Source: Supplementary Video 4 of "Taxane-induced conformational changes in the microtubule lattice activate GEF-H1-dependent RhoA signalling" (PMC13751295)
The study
The authors use cultured cells and purified proteins to test how drugs that bind microtubules, such as taxanes, affect cells outside division, including RhoA signalling and the actin cytoskeleton.

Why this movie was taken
It is the solvent (DMSO) movie that goes with a matching movie of the same cell line given 10 µM paclitaxel. Human 1205Lu melanoma cells stably express eGFP-Lifeact, a live-cell marker of F-actin. It is a single panel, shown in inverted grey, so darker means more eGFP-Lifeact signal. Cells were imaged live on a spinning disc confocal microscope at 37 °C, one image per minute: 10 min before addition, then about 1 h after it. A blue border and the label '+DMSO' mark the frames after addition. The printed clock is hh:mm and runs from 00:00 to 01:10. Scale bar 20 µm. Whether these cells were serum-starved is not stated for this movie.

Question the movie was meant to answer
How do cell shape and F-actin organisation compare before and after DMSO is added?

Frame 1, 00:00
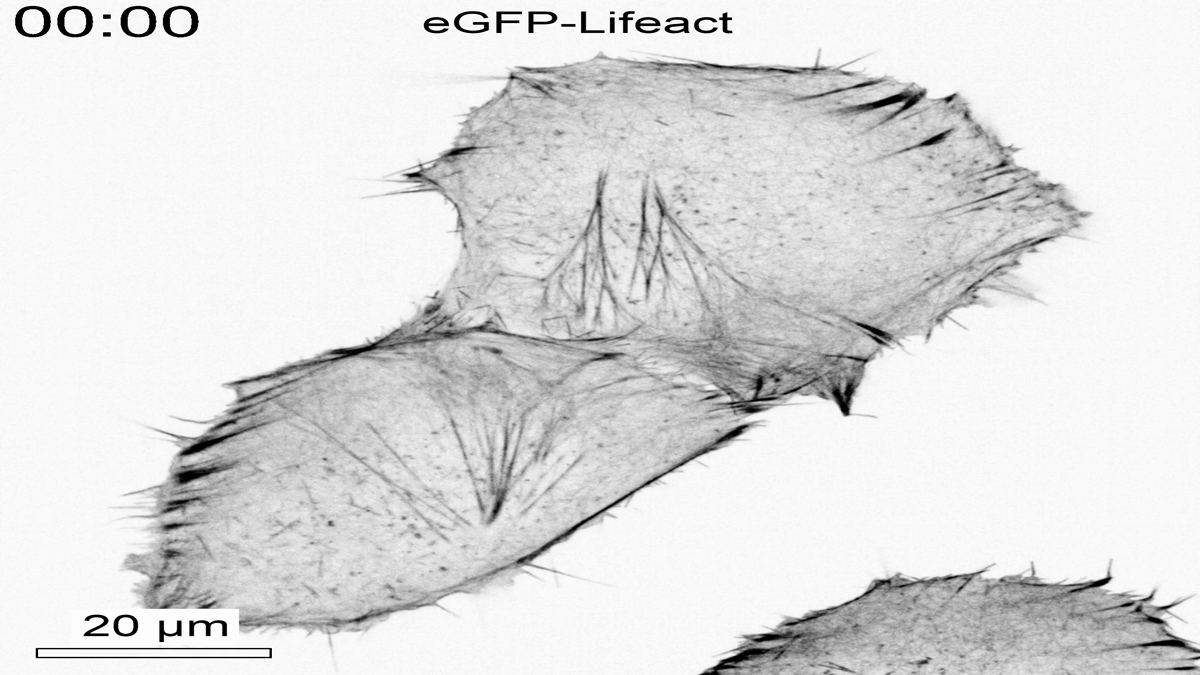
These melanoma cells hold their spread shape by balancing actin assembly, myosin II contraction and adhesion to the substrate. RhoA tips that balance toward contraction: in other cells, active RhoA drives formins to build filaments and ROCK to raise myosin activity, producing stress fibres. Microtubules feed into this partly by holding the RhoA activator GEF-H1 inactive on their lattice, so a drug that binds microtubules could alter contractility without any cell dividing. This movie tests the solvent alone, and these first ten minutes give each cell its own baseline.

Two cells lie flat and in contact, with part of a third nearby, and none is rounded, so contractile tension and adhesion appear balanced. eGFP-Lifeact shows F-actin concentrated in short, thick bundles that taper inward from the cell margins, probably anchored at focal adhesions, which are not labelled here. Thin spikes beyond the edges are filopodia or retraction fibres; one frame cannot separate them. Smooth, actin-lined concave edges between anchor points suggest tension along the cortex. Inside, fibres fan out in each of the paired cells, but most of the cell body holds only a fine meshwork and small actin puncta, so few stress fibres cross the whole cell. RhoA activity itself is not measured here.

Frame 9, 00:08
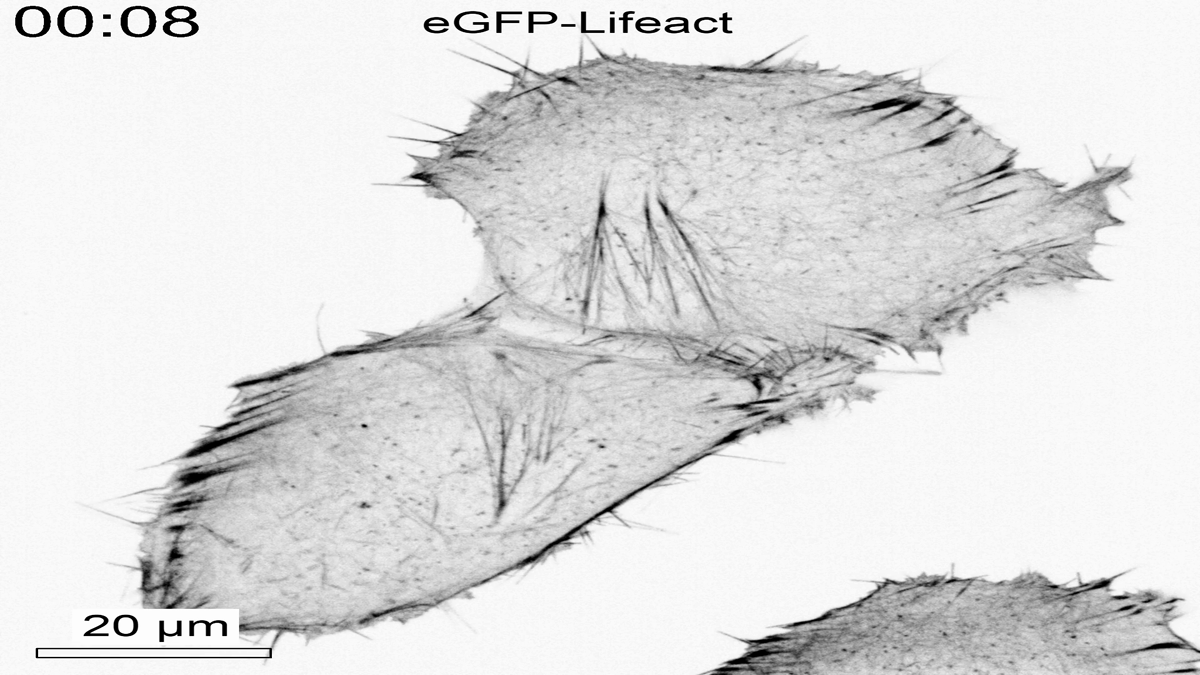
Before any DMSO, these cells are already remodelling their edges and contact while keeping their overall spread shape, so actin turnover and tension are active but roughly balanced. At the contact's outer end, the upper cell gives up an anchored corner. Its F-actin-rich sheet and thick tapered prong are intact at 00:02, a spiky F-actin patch erupts along the boundary at 00:05, and the prong shrinks to a curved spike by 00:07 and is gone by 00:08. A ruffled extension, probably from the lower cell, now holds that ground. Adhesions giving way, with Arp2/3-driven assembly taking over, would explain the exchange. The upper cell also draws its concave margin inward, and a pale strip opens along part of the boundary, suggesting that contact is loosening there. Its free tip pushes outward late.

The upper cell's internal fans lose fine side branches and become fewer, straighter bundles with nearly fixed apices, consistent with bundling under tension on stable adhesions. The lower cell's fan thins instead, so there is no shared shift toward contraction. Spikes on the upper cell now reach beyond its former edge, which makes those filopodia rather than retraction fibres. Later changes must exceed this baseline.

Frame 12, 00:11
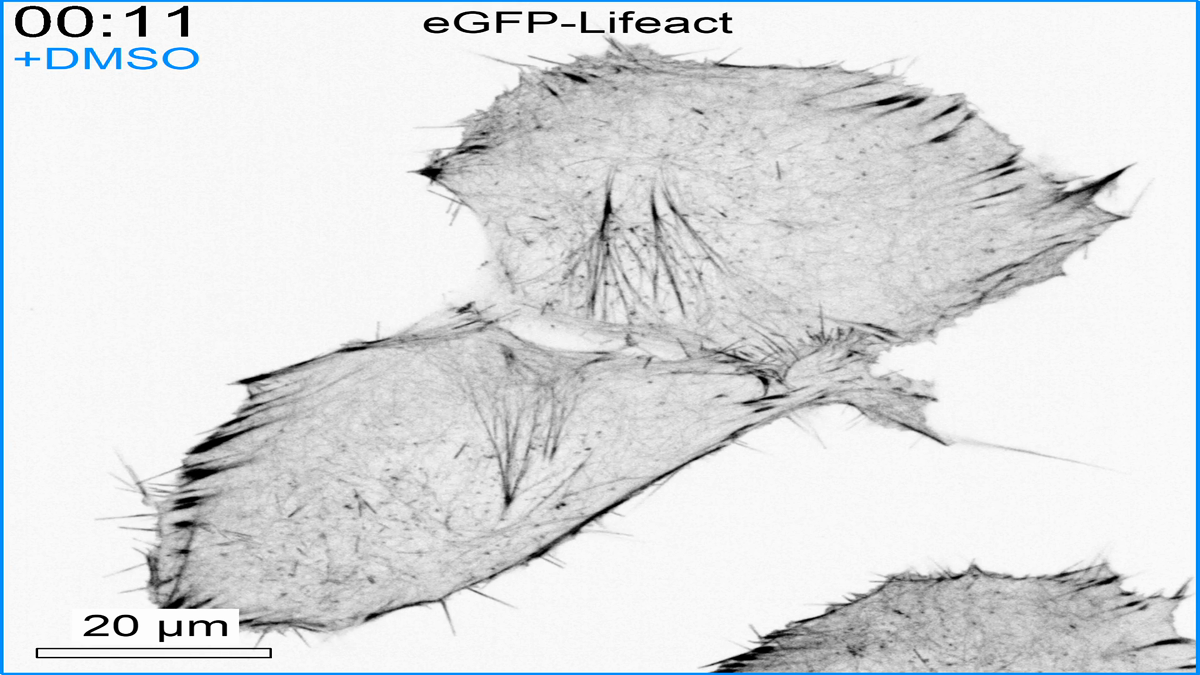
The lower cell is turning its ruffled edge beside the contact into a directed protrusion, and this begins before DMSO. A spike-like extension at 00:09 becomes a fan by 00:10, edged by an actin bundle. At 00:11, the first frame after addition, the sheet reaches several micrometres beyond its 00:08 edge, with a long thin filopodium ahead of it. This growth is probably Arp2/3-driven branching in the sheet and formin or Ena/VASP elongation in the spike. Its continuity with the lower cell's margin strengthens the earlier assignment to that cell.

The upper cell's neighbouring ruffled margin smooths, and its free tip gathers F-actin into a thick bundle by 00:10, suggesting new anchorage under tension. Both internal fans now show more fine fibres again, so the bundling and thinning noted earlier look like fluctuations rather than trends. The pale gap along the contact persists. One minute of solvent has caused no evident collapse or general stress-fibre gain.

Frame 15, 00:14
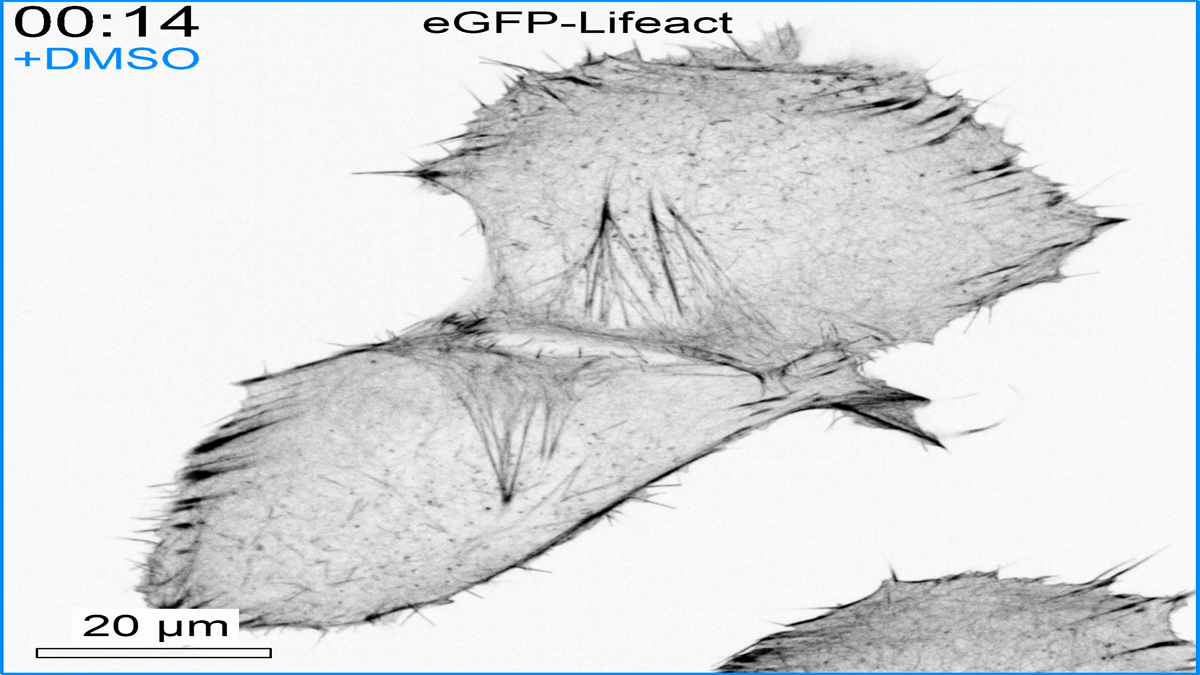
The lower cell's protrusion stops advancing and is now being consolidated. Its leading corner stays put while the ragged front smooths into a concave edge between two points, and F-actin along its sides thickens into bundles by 00:14. This suggests that branched growth is giving way to myosin-tensed bundles on new adhesions. The filopodium ahead of it swings and bends, parts of it leaving focus, so its shaft is probably free of the substrate.

At the upper cell's free tip, the thick prong collapses into a dense F-actin knot by 00:12 and then disperses, leaving the neighbouring prong as a single dark point. The earlier reading of this bundle as new anchorage was too strong; any attachment was brief. Elsewhere this cell pushes thin sheets between its marginal bundles, extends a long spike from its opposite corner and raises a ruffle at 00:14.

Both fans keep their apices and the contact gap persists. Four minutes into DMSO, remodelling remains local, with no cell-wide contraction or stress-fibre gain.

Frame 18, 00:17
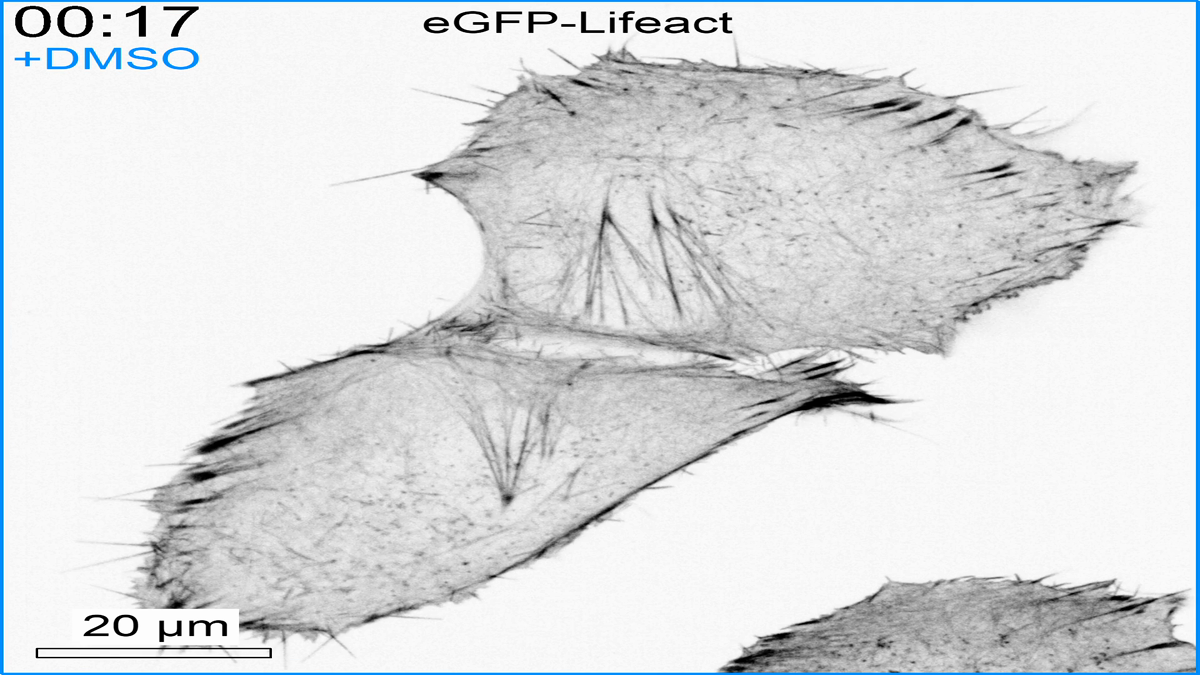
The lower cell is withdrawing the protrusion it had just built, while the upper cell pushes new sheets outward. At 00:15 the lower cell's two-pointed fan is still intact. By 00:16 its outer point has frayed and the sheet between the points is lost, and by 00:17 a short, dense F-actin taper with thin trailing fibres remains. Weak adhesion giving way under myosin tension is the likely cause, so the consolidation I described at 00:14 did not last. The pale gap also extends beside the protrusion's base, suggesting further loosening of the contact.

The upper cell spreads a broad sheet beside its free tip at 00:15; the sheet ruffles and partly leaves focus at 00:16, and part remains as a wider tip at 00:17. Its margin toward the contact also advances as bundles there fade, probably as Arp2/3-branched actin replaces them.

Both fans keep their apices. Seven minutes into DMSO, one cell's local retraction and its neighbour's spreading give no shared contractile response.

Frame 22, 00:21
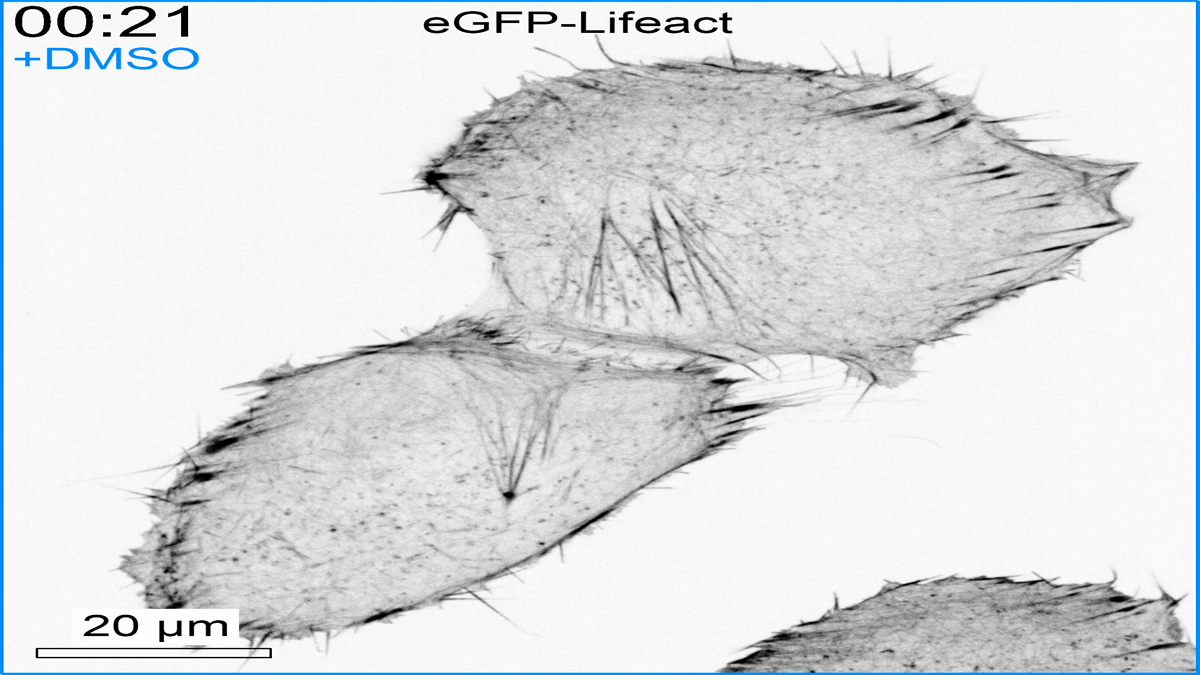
The lower cell releases its failed protrusion quickly, then anchors the edge again nearer the cell body. The tip recoils by several micrometres between 00:17 and 00:18, then slows. By 00:21 the dense taper has become a blunt end with separate parallel F-actin bundles, probably on surviving or new adhesions. Fast then slow fits adhesions giving way under stored tension. The thin strands left over the vacated ground are retraction fibres. This cell's opposite end meanwhile ruffles and pushes out a small sheet by 00:21, hinting at a shift in polarity.

The upper cell extends spikes and then a small sheet into the space opened by its neighbour. Its free tip loses most of its ruffled sheet, returning to a concave edge between two prongs, with tapered bundles behind.

Actin puncta become more prominent among the upper fan's bundles from 00:19, perhaps endocytic patches, though a slight focus shift could contribute. Both fans keep their apices. Eleven minutes into DMSO, retraction remains local, without general stress-fibre gain.

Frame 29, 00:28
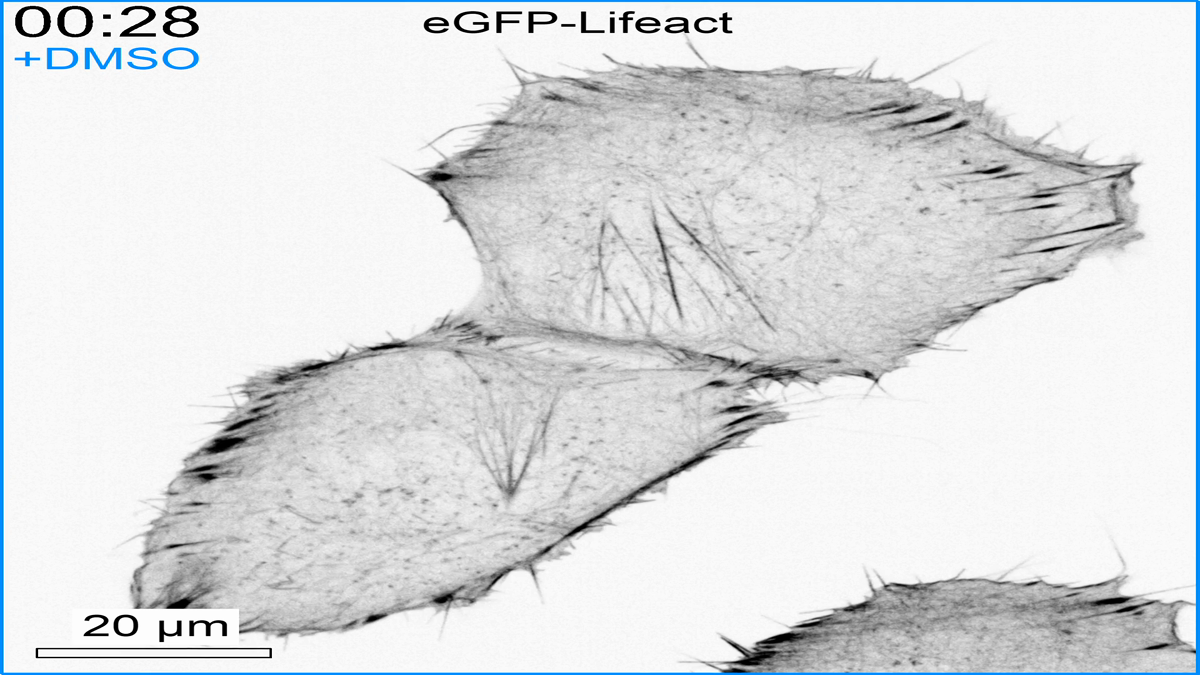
The two cells are rebuilding contact where the lower cell's failed protrusion left space. The upper cell's new sheet becomes a spiky margin by 00:23 and reaches its neighbour's corner around 00:24. F-actin then thickens where they meet and remains dense at 00:28. Filopodia and branched actin probably make first contact, and adhesion then recruits a cortical bundle, though overlap of the two edges would look similar. A pale strip persists along the older boundary, so the loosening I described did not lead to separation.

The upper cell's opposite corner packs F-actin into its edge until 00:24, then loses its ruffles, leaving straight bundles and a taut, actin-lined concave margin. Its free tip ruffles at 00:26–00:27 and partly fills the gap between its prongs. The lower cell's far-end sheet also smooths into a rounded edge, which weakens my suggestion of a polarity shift.

Both fans are recognisable but sparser. The upper fan loses side branches and puncta, and the apex nearer the concave margin fades, while its outer bundle lengthens toward the rebuilt contact, perhaps gaining anchorage there. The lower fan thins too. Eighteen minutes into DMSO, neither cell shows overall contraction or general stress-fibre gain.

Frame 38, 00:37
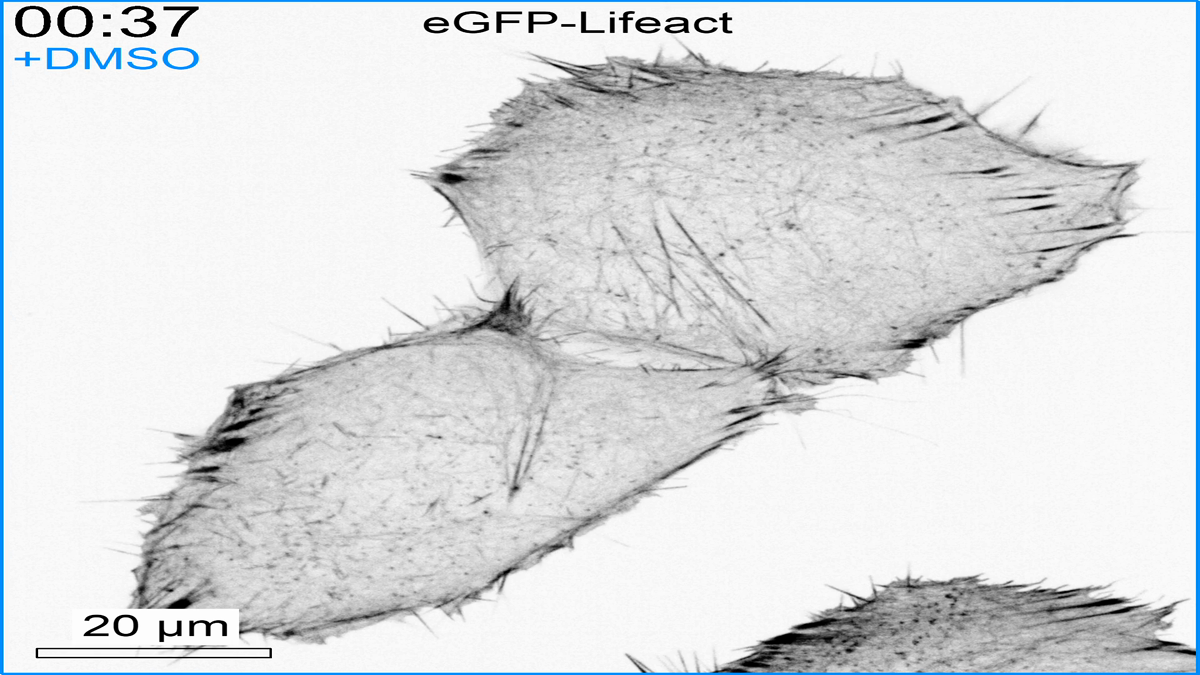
The lower cell fires a brief burst of actin assembly at the contact's concave end, then gathers it into a tapered corner. F-actin thickens there at 00:30, becomes a dense spiky patch by 00:32 and radiates about 12 µm across by 00:34, overlapping the upper cell. By 00:36 it is shrinking, and at 00:37 bundles run from its point back into the lower cell. Smaller spiky clusters stood at this site at 00:12–00:16 and 00:19–00:22, so it was already prone to actin assembly. Arp2/3-driven assembly with filopodia, then myosin-driven compaction on a new attachment, would produce this sequence. Ownership is a guess from that continuity; the upper cell may contribute.

The lower fan loses branches on the side nearest the burst, leaving a few bundles that curve toward the new corner, so tension may be rerouted there. The upper fan is being rearranged: the apex nearest the burst almost disappears and the thickest bundle thins, while the outer bundle becomes as dense near the rebuilt junction as at its old apex. Anchorage may be moving toward the contact. The rebuilt junction stays F-actin-rich and spiky, and the pale gap persists.

The upper cell's free tip becomes concave again. Twenty-seven minutes into DMSO, the cells stay spread without general stress-fibre gain.

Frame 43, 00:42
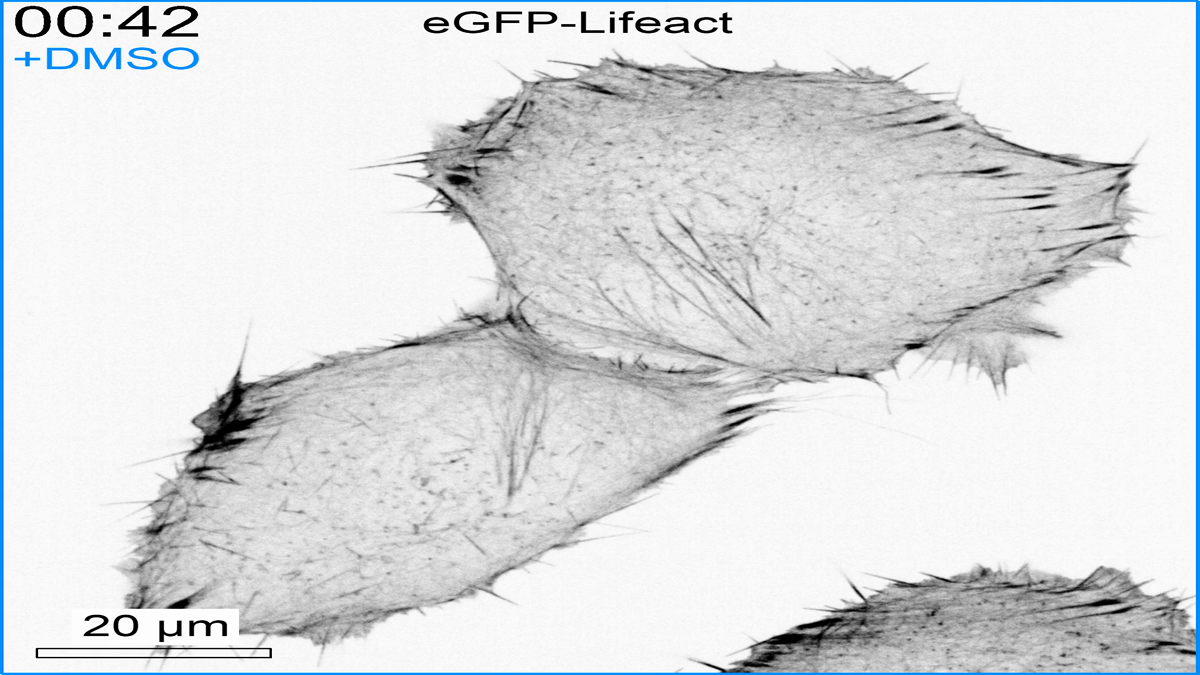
The lower cell dismantles the actin-rich corner it made at the concave end of the contact, so my inferred new attachment there was short-lived. The dense spikes shrink from 00:39, and by 00:42 a broader band of F-actin curves from the old corner along the lower cell's contact edge. Disassembly of the spikes and myosin-driven alignment along the border would explain this. At the contact's other end, the rebuilt junction loses its dense spiky actin by 00:41–00:42, although the cells still touch and the gap persists.

The upper fan is changing its geometry. Its old apices fade, fine branches appear among the bundles, and the main outer bundle is now densest at its end near the contact, where neighbouring fibres converge. Anchorage has probably shifted toward the contact. The lower fan opens back into several faint fibres without recovering its earlier density.

The upper cell launches a ribbed fan from its margin beside the free tip: small at 00:41, several micrometres long at 00:42, probably by Arp2/3-driven branching with bundled ribs. Its opposite corner ruffles and extends long spikes, while the lower cell's outer shoulder ruffles briefly, then accumulates F-actin. Thirty-two minutes into DMSO, protrusion remains vigorous without overall contraction.

